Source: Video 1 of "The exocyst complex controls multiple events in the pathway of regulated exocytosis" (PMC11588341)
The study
The authors use the larval salivary gland of Drosophila melanogaster, which packs mucin (Sgs3) into secretory granules and later releases it, to study the exocyst, an eight-subunit vesicle-tethering complex. They lower the level of each subunit by RNAi and also film tagged Sec15, one of the subunits.

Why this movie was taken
To view Sec15 together with a Golgi marker in living tissue. It shows an unfixed gland from an early third-instar larva raised at 18°C (about 168 h, equivalent to about 72–96 h at 25°C), before Sgs3 is made. Genotype: UAS-GFP-sec15/UAS-RFP-Golgi; fkh-Gal4 (salivary gland driver). Cyan is GFP-Sec15, the exocyst marker; red is RFP-Golgi, the trans-Golgi marker. No RNAi is used. Single panel: a 3D reconstruction of six confocal slices 0.44 µm apart, inside a green box with ruled axes; crop 8 µm. Frame acquisition time 2.25 s, 78 frames per channel; the caption gives a total video time of 77 s, which does not match, so elapsed time is uncertain. No clock is printed.

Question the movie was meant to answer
Where are the Sec15 and trans-Golgi signals relative to each other, and does this change over time?

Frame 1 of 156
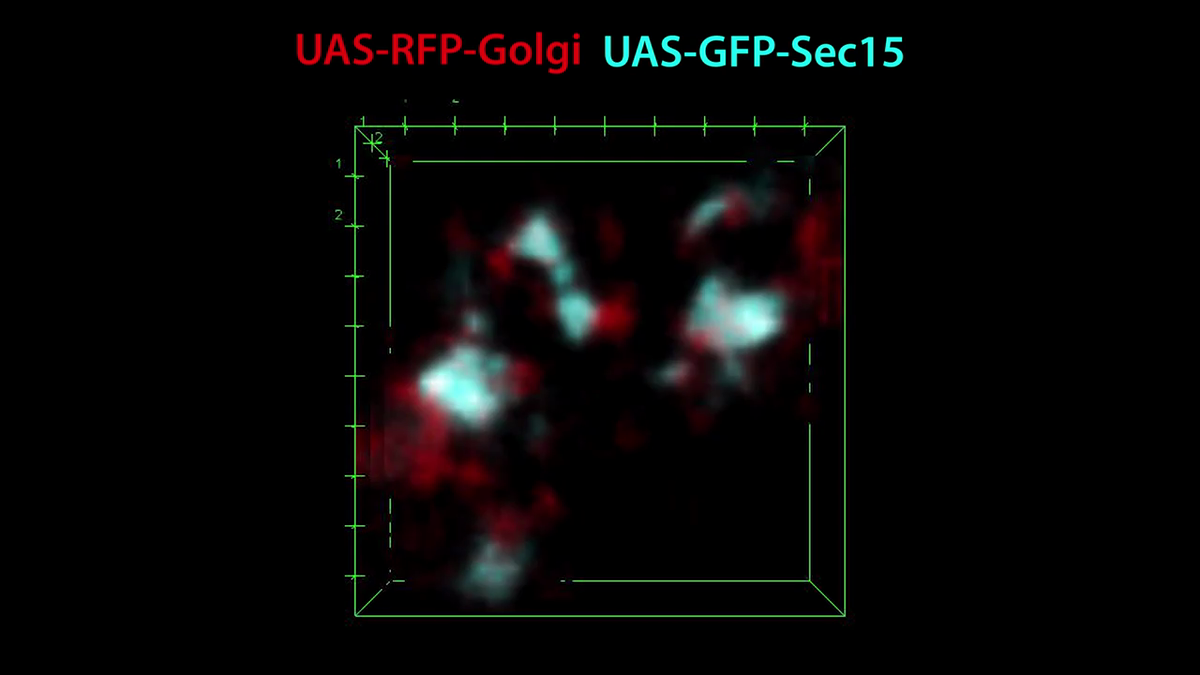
Larval salivary gland cells are secretory specialists, and this 8 µm crop samples a small part of the cytoplasm of this tissue before it begins making the mucin Sgs3. As in other insect cells, the Golgi is not one ribbon but many small stacks scattered through the cytoplasm. Cargo enters from nearby ER exit sites and leaves at the trans face, labelled here by RFP-Golgi. Sec15 is an exocyst subunit; in other systems it binds Rab11 on vesicles, and the exocyst helps dock them at the plasma membrane before SNARE-driven fusion (PMC8572004). In Drosophila cells, recycling endosomes, where Rab11 acts, attach to the trans side of many Golgi stacks (PMC7202783), so Sec15 near the Golgi could mark such a neighbour. The movie asks whether that association lasts.

At the start, GFP-Sec15 is already concentrated in a few discrete patches, the largest 1–2 µm across, with fainter puncta around them. The most distinct RFP-Golgi elements abut these patches: one sits against the end of a chain of linked Sec15 bodies, and others fringe the large clusters. RFP signal also runs through most of the Sec15 area itself, so the two are not cleanly separate; mixed membranes, overlap in depth or crosstalk between channels could each supply it. Because Sec15 is overexpressed, some clustering may be exaggerated. One frame cannot show whether these pairings last.

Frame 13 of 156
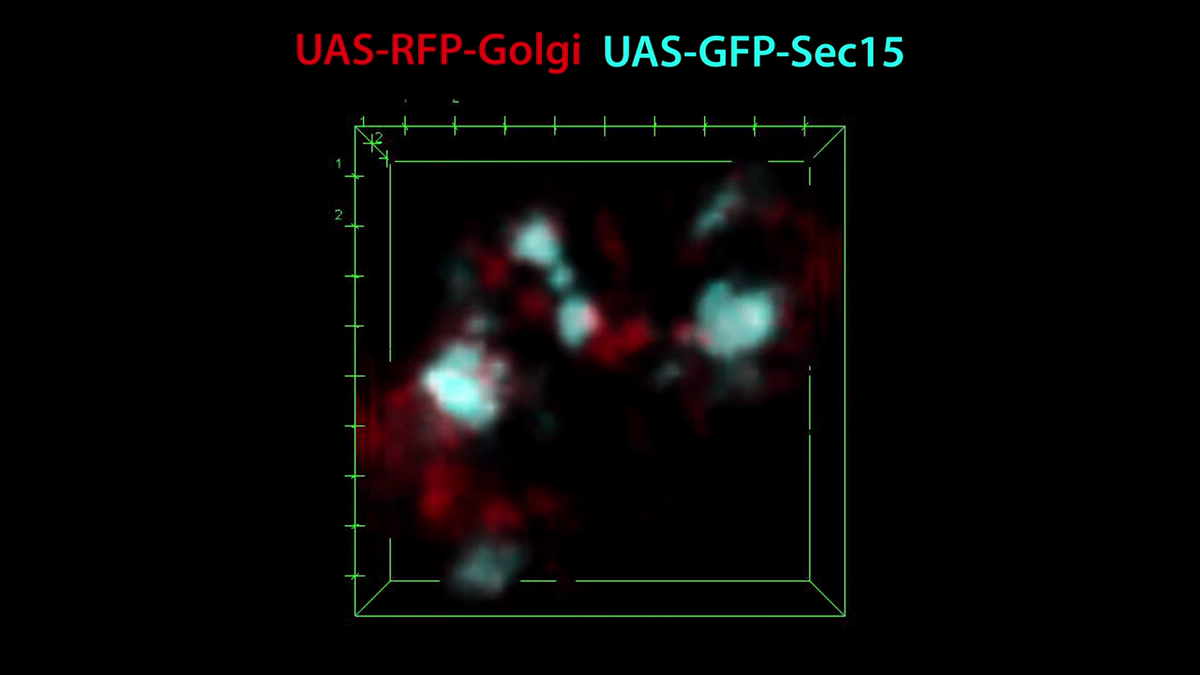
The Sec15 clusters hold their places while the trans-Golgi membranes beside them remodel within seconds, so the two behave as neighbouring, partly independent compartments. The clearest case is the Golgi element at the end of the Sec15 chain. It first presses closer, and a rim of overlapping signal forms at the contact. It then extends an irregular arm about 1 µm long toward the large cluster opposite, without losing that contact. Sec15 does not visibly enter the arm, and the chain keeps its linked shape.

The arm could be a trans-Golgi tubule drawn out by motors on microtubules, or a second Golgi element arriving from another depth; the small separate spot near its tip in between leaves both open. Elsewhere, the Golgi element flanking the other large cluster disappears as a distinct body, leaving only faint overlap at that edge, so not every pairing is stable. Persistent contact at the chain suggests physical attachment, perhaps tethering, but overlap in depth remains possible and nothing here tests exocyst function.

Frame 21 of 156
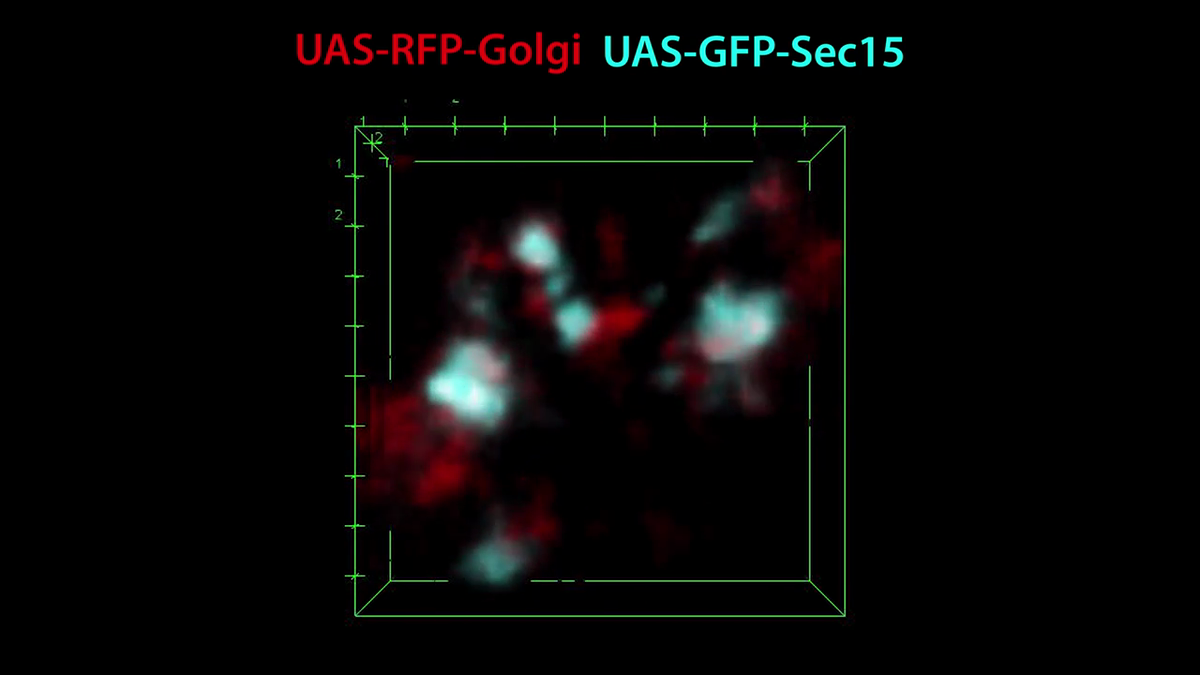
The trans-Golgi element at the end of the Sec15 chain keeps reshaping but does not leave its partner. It draws its irregular arm into a compact body against the terminal Sec15 body, then stretches out again as a narrower, tapered process. This favours one flexible membrane element over a second one arriving, though tilting in depth could look similar. The rim of overlapping signal at the contact is lost while the two stay side by side, so it was probably a passing overlap in projection or brief intermingling. A faint Sec15 punctum now lies just beyond the process tip; whether it budded there or drifted in is unclear.

The large Sec15 clusters stay in place, but mixed signal becomes clearer on one side of each, suggesting that trans-Golgi membrane is interleaved with Sec15 or lies above or below it. Contact thus outlasts any particular overlap, as expected if the compartments are adjacent or loosely tethered, but the movie does not show that Sec15 does the tethering.

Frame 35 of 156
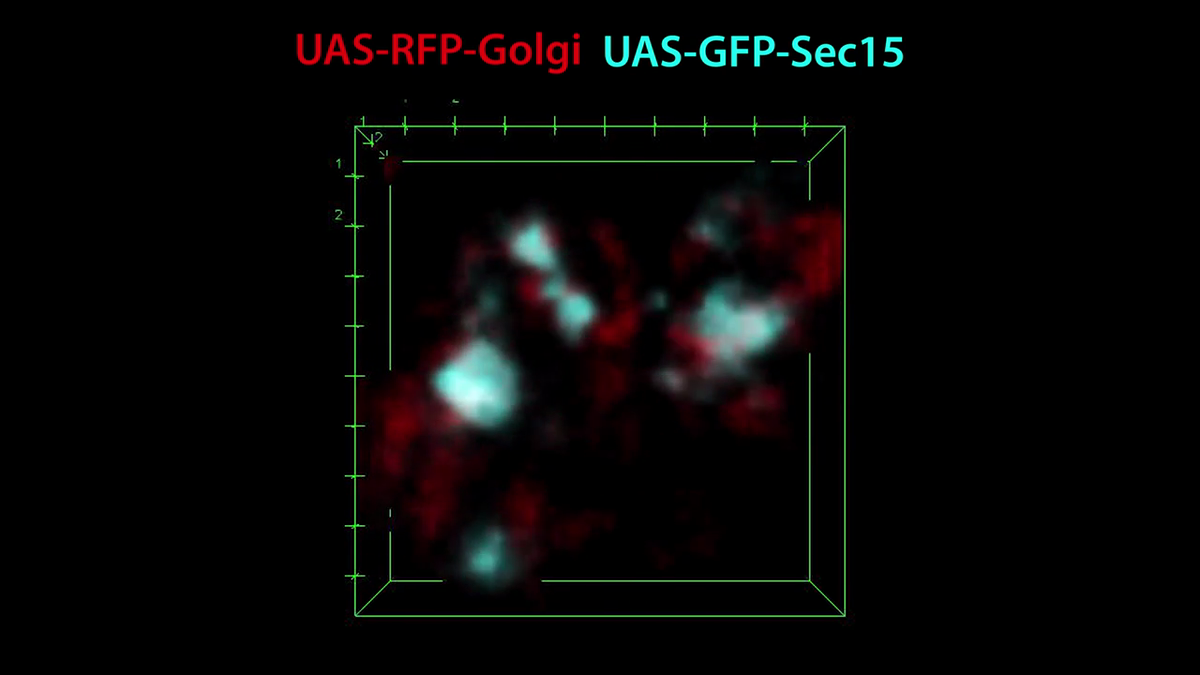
The trans-Golgi membranes keep redistributing around Sec15 clusters that stay anchored, so the pairing is between neighbourhoods rather than fixed partners. Beside the largest cluster, a compact Golgi body loosens into a dimmer, drawn-out patch, probably as membrane tubulates, disperses or tilts in depth. The mixed signal on that cluster's far side fades too, leaving it more uniformly Sec15. The opposite large cluster shows the reverse: Golgi signal gathers at its edge and a new patch appears just beyond it. Because Golgi signal rises here as it falls elsewhere, bleaching alone cannot explain the change.

The tapered process at the Sec15 chain withdraws into a compact body, which ends dimmer, displaced and barely touching its partner, weakening the earlier case for firm attachment. The faint Sec15 punctum beyond its former tip stays put, so it was probably independently held rather than carried by the process. Not all Sec15 is equally stable: one small elongated body becomes faint and fragmented, while another tightens into a brighter spot.

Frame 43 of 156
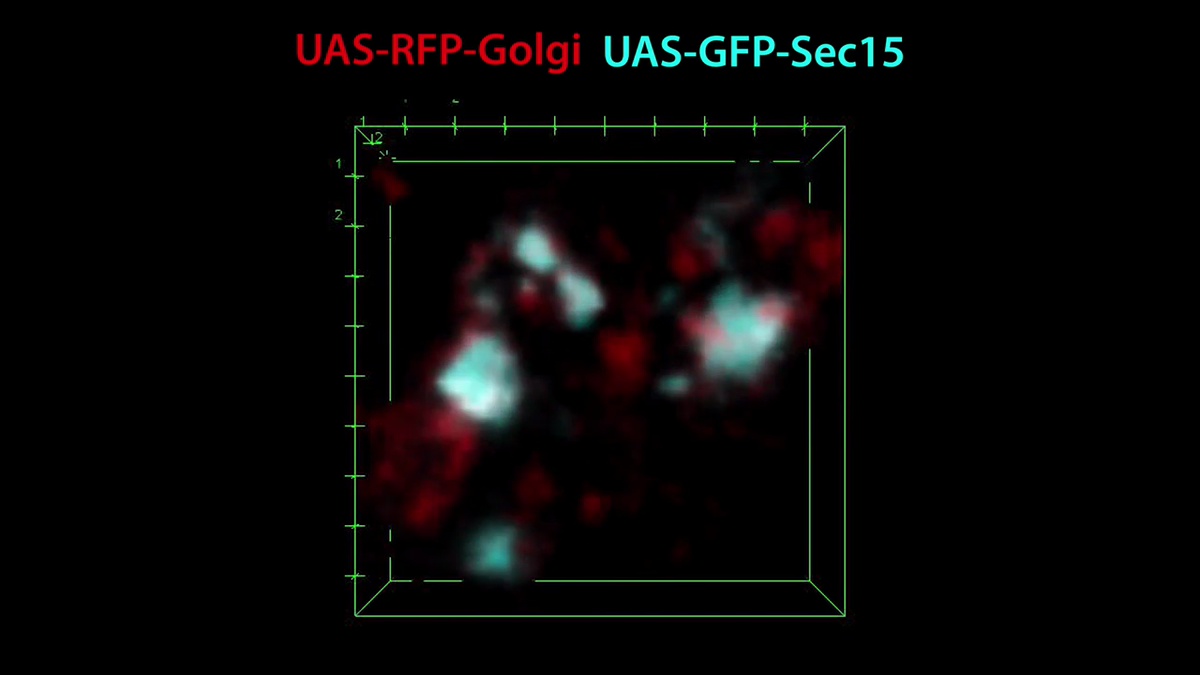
The Sec15 compartment now remodels too, though more slowly and over shorter distances than the trans-Golgi. In the chain, the small middle link merges with the lower body, leaving two Sec15 bodies, the lower one longer and curved. This could be fusion or coalescence of Sec15-bearing membranes, or a tilt that hides the link.

The Golgi element at the chain's end first sends a thin process up alongside it, becomes branched, then rounds up about half a micrometre or more away, leaving a clear gap. That further weakens the case for a fixed tether there, while the faint Sec15 punctum nearby holds its place.

Around the opposite large cluster, Golgi signal leaves the outer patch below it and overlap shifts, ending on two flanks. An extended Golgi patch nearby resolves into separate bodies, and another stays beside a faint Sec15 arc. Golgi membrane also gathers against the largest cluster's lower edge. Contacts are thus lost and gained locally, probably as Golgi membranes tubulate and regroup.

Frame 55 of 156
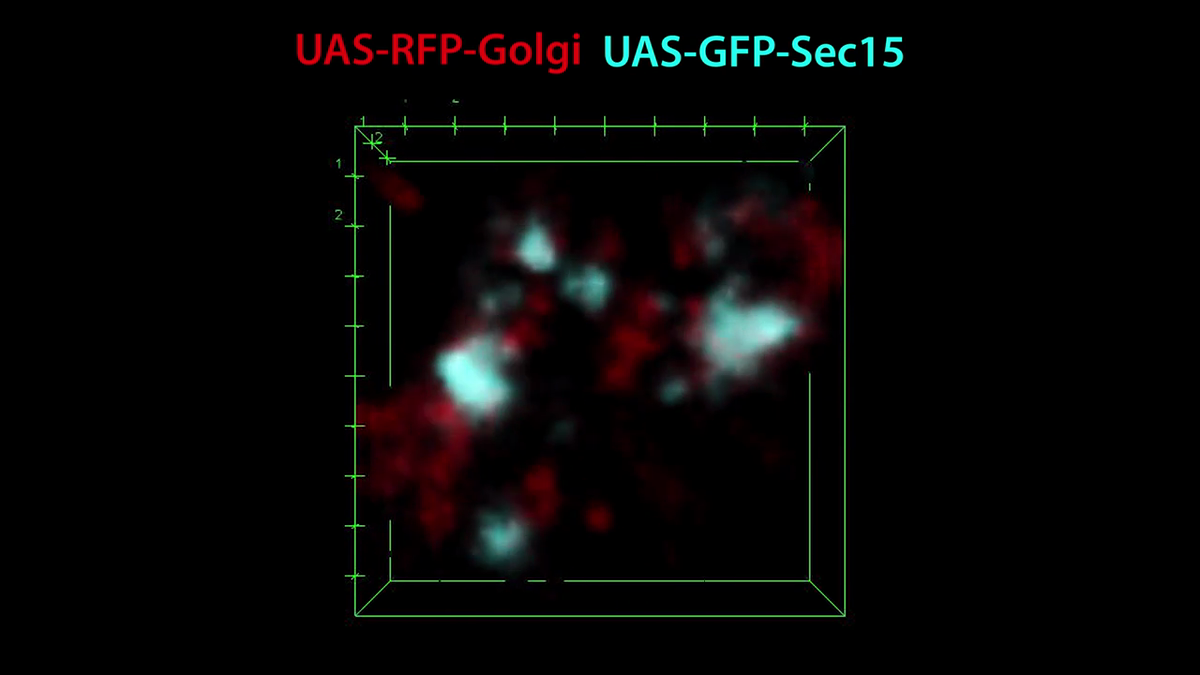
The Sec15 chain rearranges rather than breaks, so its bodies behave as linked but changeable structures. The curved lower body rounds up, dims and becomes lobed, and the neck to its upper partner thins to a faint bridge. The two stay about 1.0–1.3 µm apart, no farther than before. By the end a smaller Sec15 body shows again on the side of the lower one that faces the upper, near where the middle link had been. The earlier merger was therefore brief, or a tilt had hidden the link.

Trans-Golgi membrane is again faster. A small element between the chain and the largest cluster briefly stretches to the lower Sec15 body, withdraws, and later lies against the cluster's near edge, with slight overlap at the contact. It probably samples neighbouring Sec15 domains in turn, although one element may have replaced another. The rounded Golgi body beyond the chain lengthens into a branched patch; it does not regain the chain, but one branch reaches the faint Sec15 punctum nearby.

At the opposite large cluster, both overlapping flanks fade while Sec15 tapers to one side, and the separate Golgi bodies nearby join into an arc around it. Proximity thus persists while overlap turns over.

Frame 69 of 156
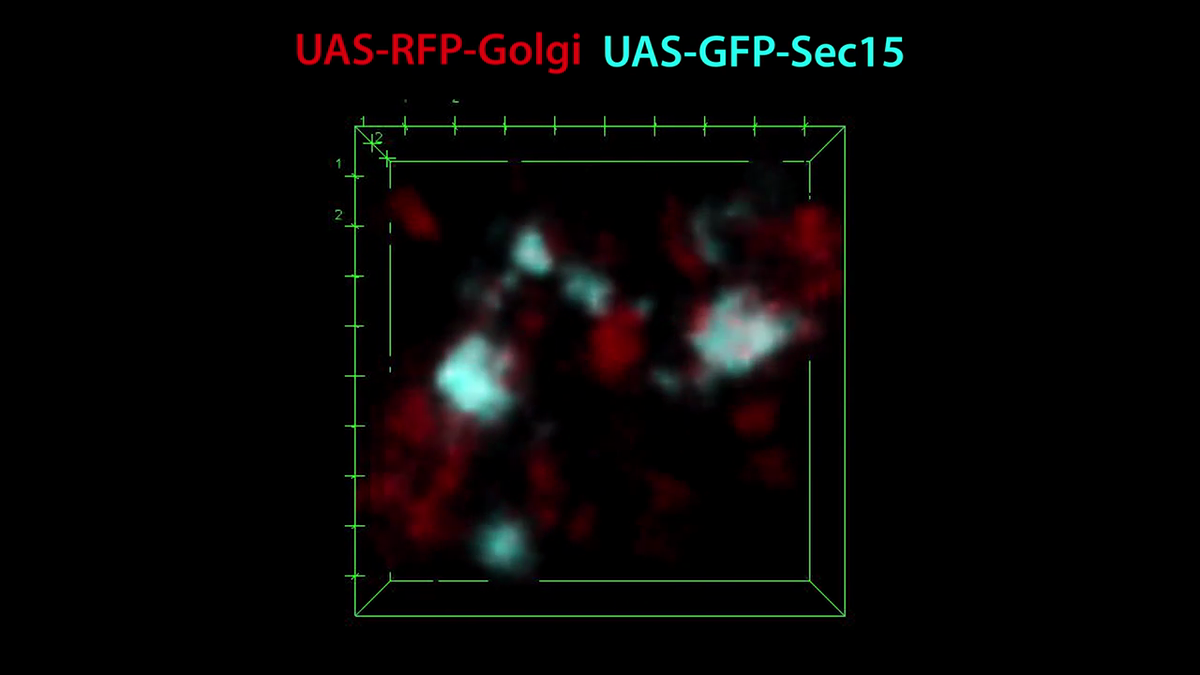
The trans-Golgi beside the Sec15 chain regroups and regains contact, so losing a partner here is reversible. Its branched patch first tightens while its lower part fades, keeping its upper end against the faint Sec15 punctum. A separate lower body then appears and merges with it, and the whole rounds into a brighter body against the lower Sec15 body of the chain. That Sec15 body elongates toward it as they meet, without obvious mixing. Coalescence of Golgi membranes, or elements rotating into line, could explain this; the return favours a shared neighbourhood or weak, renewable tethering over a permanent link.

At the largest cluster, the small Golgi element detaches and dims, yet mixed signal persists on a small Sec15 lobe at that edge, perhaps left-behind or overlying membrane. On the opposite flank, Golgi signal draws out into a streak and recedes. Beyond the upper chain body, another Golgi element moves in from outside the sampled region, then stops.

The other large Sec15 cluster loses its taper and becomes more compact, with Golgi signal speckled through it. The surrounding Golgi arc breaks into denser bodies, and new ones appear below, perhaps arriving from another depth.

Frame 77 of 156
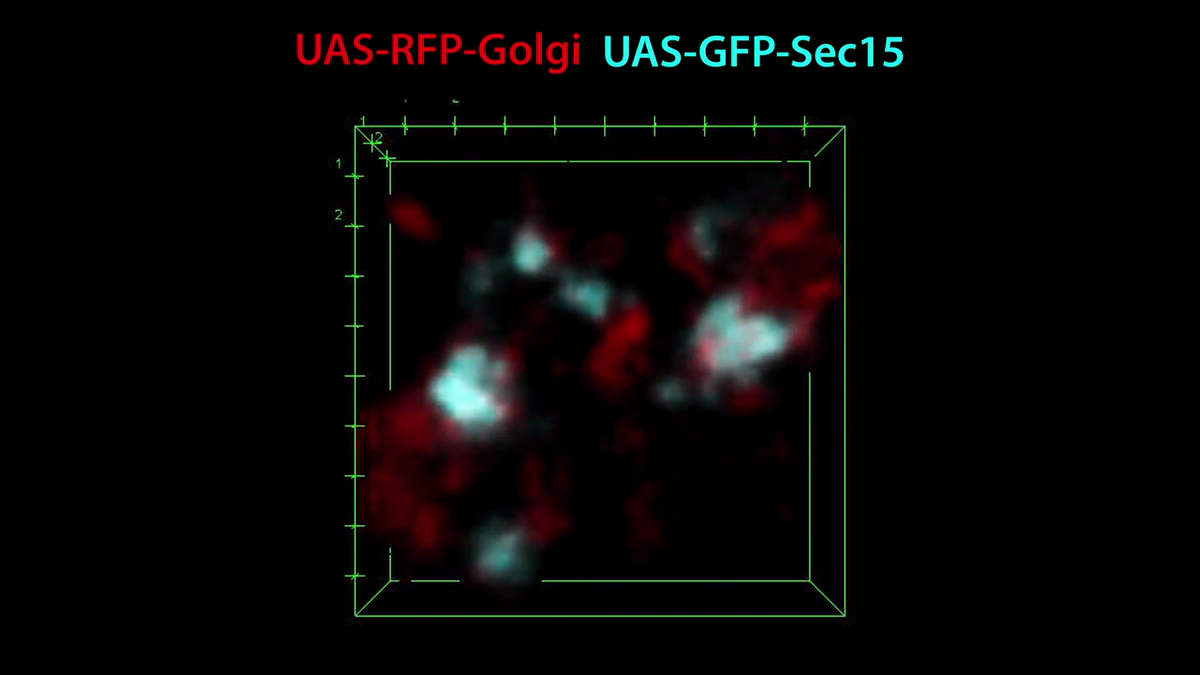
Trans-Golgi membrane converges on Sec15 bodies at several places at once, while most Sec15 bodies barely move, strengthening the idea of a shared neighbourhood with exchangeable contacts. Below the cluster opposite the largest one, a separate Golgi body lengthens, shifts about 0.4 µm and ends as a compact body against the cluster's underside, as its lower neighbour fades. Near the isolated lower Sec15 body, Golgi fragments gather into a patch beside it. Capture or short-range transport could explain these approaches, although rearrangement in depth is possible.

At the largest cluster, a small Golgi spot appears close to the edge that lost contact earlier, then reaches it and spreads into a thin strip. The Sec15 there becomes notched and lobed, with Golgi signal strongest at the indentations; weaker Golgi signal across the body means interlocking and mixing cannot be told apart.

Beside the chain, the Golgi body stays round at first, then quickly stretches into a curved element, with its brighter end close to the lower Sec15 body and a dimmer tail trailing away. The faint Sec15 punctum there moves too, about 0.4 µm toward the lower chain body, so small Sec15 carriers are not all fixed. Reshaping of the Golgi need not break proximity.

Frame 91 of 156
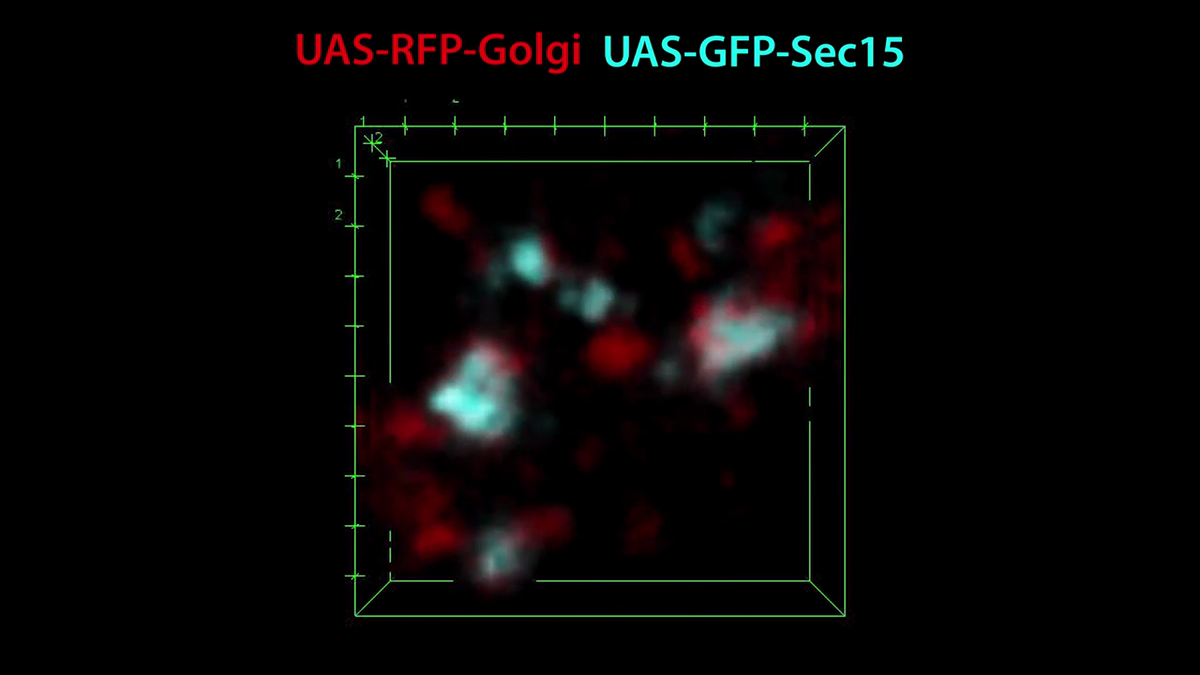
Trans-Golgi membrane keeps turning over its contacts with Sec15, and the approaches seen earlier have different outcomes. The Golgi element beside the chain draws in its trailing tail, passes through a lobed, then oblique form, and rounds up close to the lower Sec15 body with little or no overlap. This fits one flexible element being pulled and relaxing, though rotation in depth could contribute.

At the largest cluster, Golgi signal builds along the upper edge late in the interval and mixes with that Sec15 lobe, while the brightest Sec15 remains lower down. The opposite cluster flattens as Golgi signal gathers on its side nearest the chain. The Golgi body at its underside separates and dims, so that apparent capture was brief.

Golgi fragments beside the isolated lower Sec15 body condense, and mixed signal on that Sec15 rises. The Golgi element beyond the upper chain body, almost still until late in the interval, then shifts about 0.6 µm and begins to close on it, with a fainter Golgi spot lying between the two. This pause and start suggests intermittent transport.

